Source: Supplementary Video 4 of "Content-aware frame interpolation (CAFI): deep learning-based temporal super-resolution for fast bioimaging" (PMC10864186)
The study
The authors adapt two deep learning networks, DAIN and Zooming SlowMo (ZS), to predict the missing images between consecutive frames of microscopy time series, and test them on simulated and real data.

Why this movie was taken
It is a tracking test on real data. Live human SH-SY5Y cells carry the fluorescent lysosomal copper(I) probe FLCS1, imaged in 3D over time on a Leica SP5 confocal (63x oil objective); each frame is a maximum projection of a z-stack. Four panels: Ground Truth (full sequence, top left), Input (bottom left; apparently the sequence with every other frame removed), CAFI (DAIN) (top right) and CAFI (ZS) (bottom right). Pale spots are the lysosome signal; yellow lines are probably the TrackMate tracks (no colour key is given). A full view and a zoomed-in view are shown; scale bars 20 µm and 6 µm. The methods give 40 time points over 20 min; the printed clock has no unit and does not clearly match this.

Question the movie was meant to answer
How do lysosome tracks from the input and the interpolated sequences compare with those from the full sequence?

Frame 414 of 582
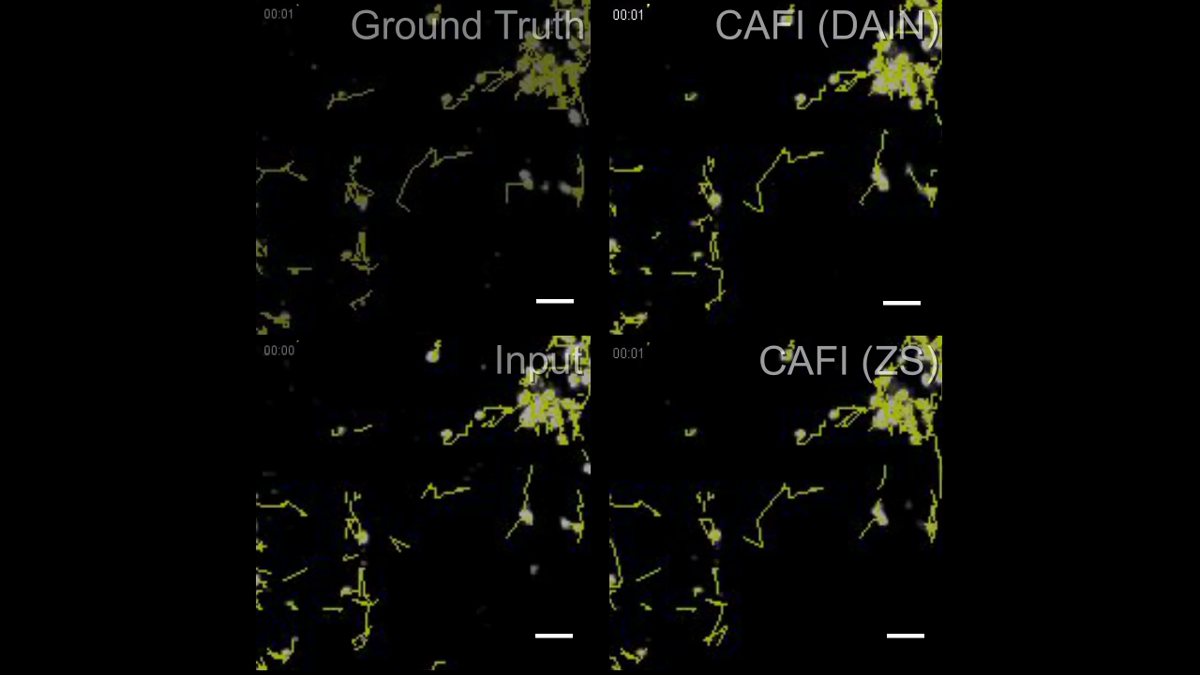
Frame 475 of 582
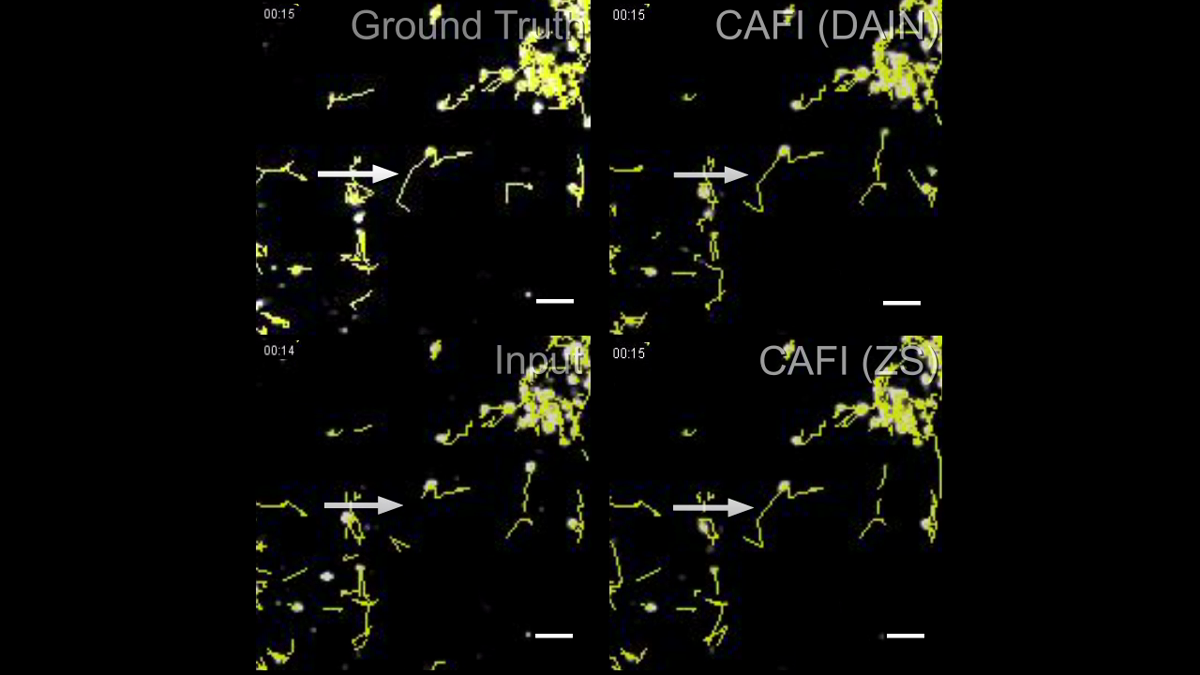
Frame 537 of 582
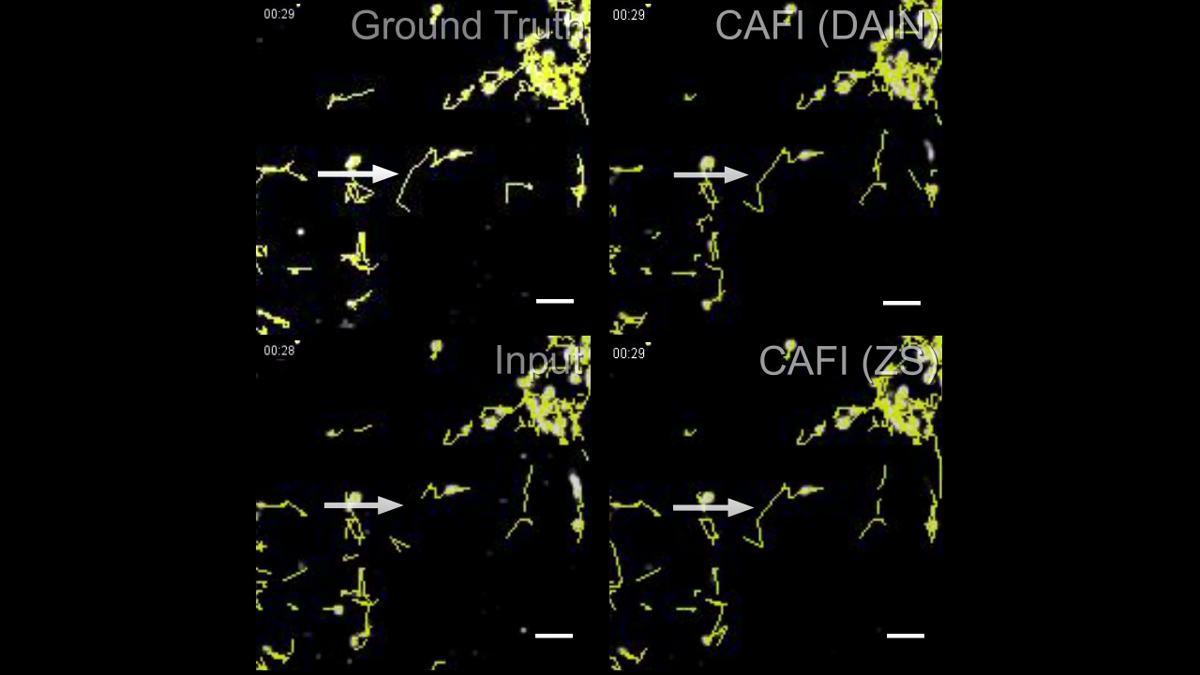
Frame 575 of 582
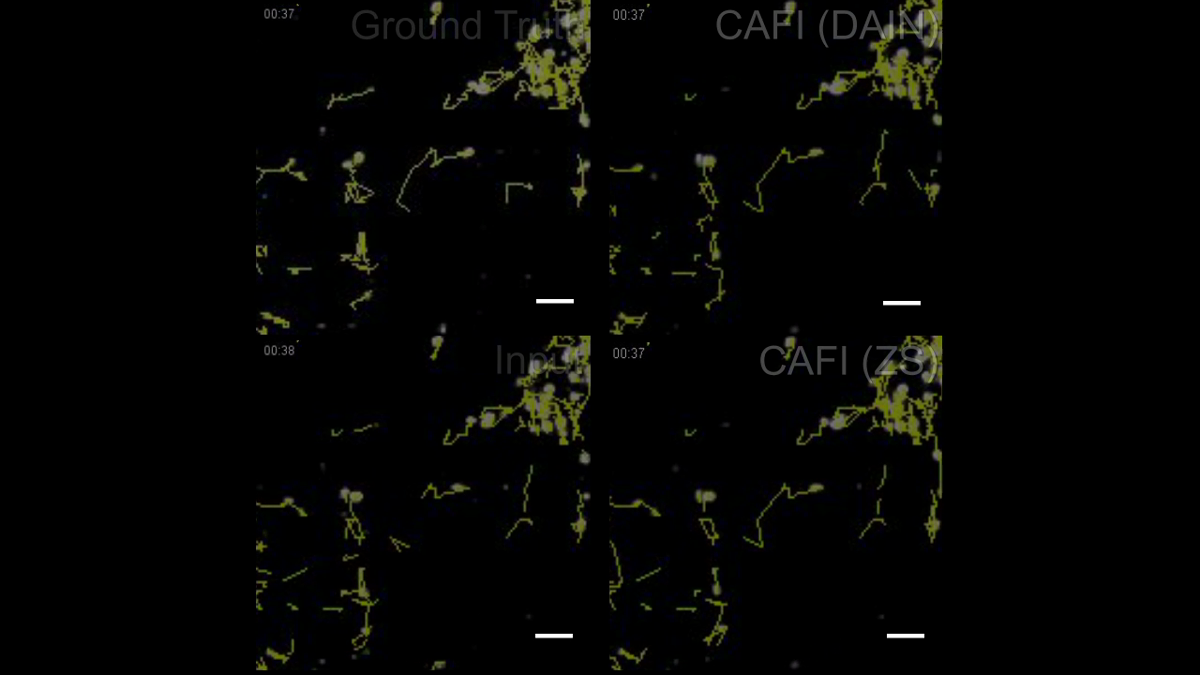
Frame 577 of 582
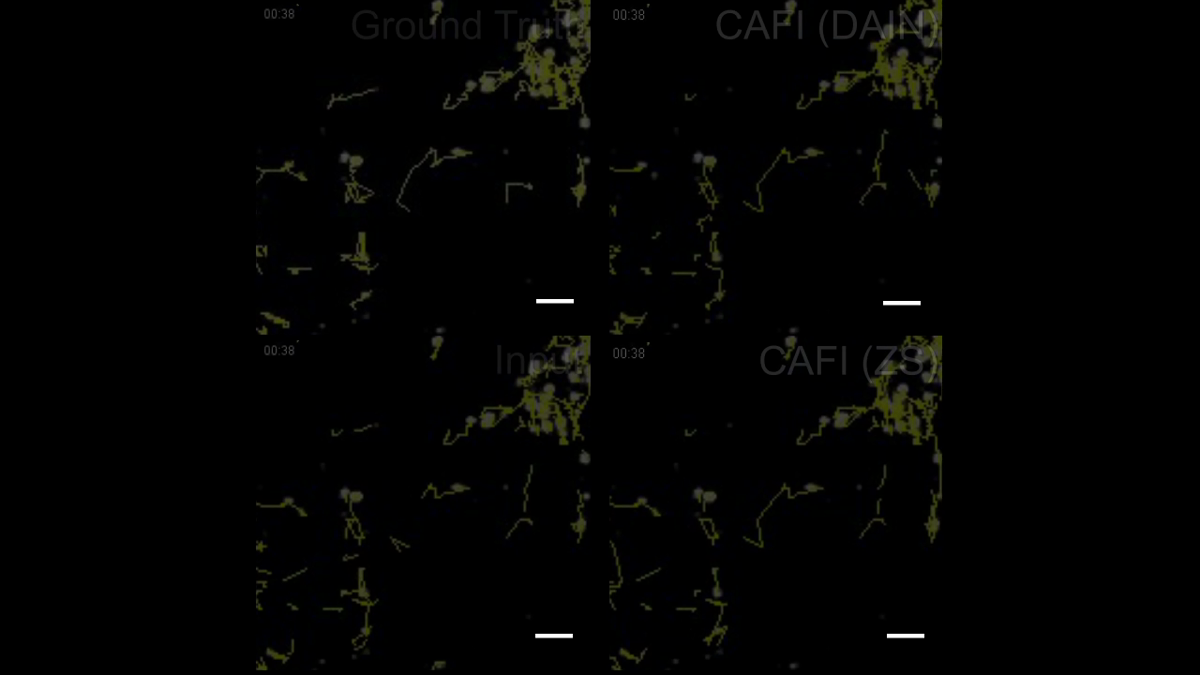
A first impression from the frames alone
Some clearly visible, mobile lysosomes carry no Ground Truth track, so the reference may miss the fastest ones. Seen: bright bodies with no track on them at 00:04, 00:07, 00:10, 00:13 and 00:26, including the probable fast runner and the body that moves up to the cluster edge by 00:15. Inference: a linking-distance or minimum-track-length filter would preferentially drop fast or short-lived organelles, so both the biology (apparent confinement) and the benchmark would lean toward slow movers. One untracked body at the far left lies in nearly the same place at 00:04 and 00:07, so speed may not explain every omission.

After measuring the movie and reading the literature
Movie's reference tracks skip bright, slow lysosomes too
In one close-up, 36 of 78 bright lysosome detections have no reference track, yet 33 of those 36 lie on a track in at least one other panel and most of the bodies move slowly, so the movie's reference is incomplete for a reason that does not look like simple loss of the fastest lysosomes.

Lysosomes alternate long runs with long pauses, so a tracker that loses the runners would make them look falsely confined. The first reader saw bright bodies without a track in the Ground Truth panel and suspected this.

What could not be tested comes first: the TrackMate file and original images are not available, so the tracker was not re-run and the cause stays unproven. One measurement also favours the first reader: untracked steps have a higher median than tracked ones (0.73 against 0.41 um, p=0.008, steps not independent).

The sighting is right. In the second close-up, 36 of 78 bright detections lie more than 1.2 um from any Ground Truth line. They are a handful of bodies: 30 of the 36 fall in six short chains. The clearest climbs to the cluster edge by 00:14-00:15.

The reading is not supported. The climbing body makes steps of 0.6-4.1 um, the left one 0.2-2.1 um, the lower-left one 0.2-2.0 um, and the middle one is almost parked for four time points; 20 of 27 untracked steps are below 2 um. The published linking limit is 8, unit not printed.

A within-movie control argues further. Input has half the frames, so a distance cut should hurt it more. Yet 32 of the 36 lie on an Input line, 30 on DAIN and 27 on ZS, against about 12 expected when the positions are shifted at random. Limits: lines are drawn for all times at once, so this is position, not proof of linking; ZS lacks most of the middle body; and three detections have no line anywhere, including the 00:07 body, which may be the runner's first fast step.

In the first close-up Ground Truth covers 173 of 185, the same as Input, and the body missed from about 00:30 then sits still. Video 3, with a simulated reference, showed no obvious omissions by eye.

The printed figure adds a warning. Fig. 5c's Ground Truth appears to include a vertical track at the climbing body, where the movie shows an L-shaped piece; this is a low-resolution match by eye. The movie's reference is therefore most likely a differently filtered or computed track set. A minimum-length filter is plausible, since untracked chains have 4-8 points, but exceptions exist and Table S8 lists none.

What remains is a modest caution: in this close-up the reference is visibly incomplete, and scores against it could penalise plausible tracks. Which version was scored is unknown. Nothing here shows new lysosome behaviour.

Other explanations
(a) Linking-distance cut drops fast organelles (first reader), about 12% as main cause. For: higher untracked median; the t7 body; the t22-26 left chain (steps 4.6, 7.4 um); in the first close-up the track is lost around a run of about 3 um per step. Against: still and slow bodies untracked; 32 of 36 on Input lines.
(b) Minimum track length or duration filter on the GT overlay only: about 30%, a sub-case of the best explanation. For: untracked chains have 4-8 points, most GT tracks 9 or more line-occupied time points. Against: the L-shaped track has 6 in t3-36 (its body also seen at t2), two edge pieces have 2 and 6, one track stops at t21 although a body is only about 1.5 um away at t22; no such filter in Table S8. It would drop short-lived, not specifically fast, bodies, so that part of the first reader's inference stays open.
(c) Spot-quality cut ("calibrated to GT number", Table S8), 10%: missed bodies are among the brightest in the displayed image; the analysed image may differ.
(d) Near-still tracks hidden under the body, 6%: possible for still bodies, not for the climbing body.
(e) Bodies leaving the volume, merging or swapping identity, 7%: may explain the break at t6-9, not the missing line in t9-14.

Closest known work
PMC10864186 (source, opened): same data, defines GT as tracker output; says ZS misses fast objects when interpolating, but not that GT lacks tracks. PMC5809147 (Spot-On, passages opened): nearest known paper outside the source; undercounting of fast particles through motion blur, defocus and tracking errors. Same general worry; differs because here most missed bodies are slow and bright and the data are organelles. Left as new: only the count for this movie and the apparent mismatch with Fig. 5c. Not opened, search openings only: PMC7670479, PMC9825786, PMC12864862. Five searches found no report of this discrepancy.

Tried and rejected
First detection thresholds far too high, found nothing, discarded. The next run counted static yellow lines as spots; replaced by a brightness cut and lower line-mask threshold. First array ran out of memory. GT scale-bar reading contaminated by other white pixels; three other panels agree on 37 px. First-close-up lookups 3-4 um off in all panels near the arrow were read as mask failure. Line-presence durations are rough, so no length threshold is claimed. The earlier wording "the same bodies are tracked in the other panels" was narrowed: ZS lacks the middle body in 6 of 7 detections at 1.2 um, and three detections have no line anywhere. The reverse also occurs: of 42 detections on a GT line, 4 are off Input lines, 1 off DAIN, 2 off ZS.

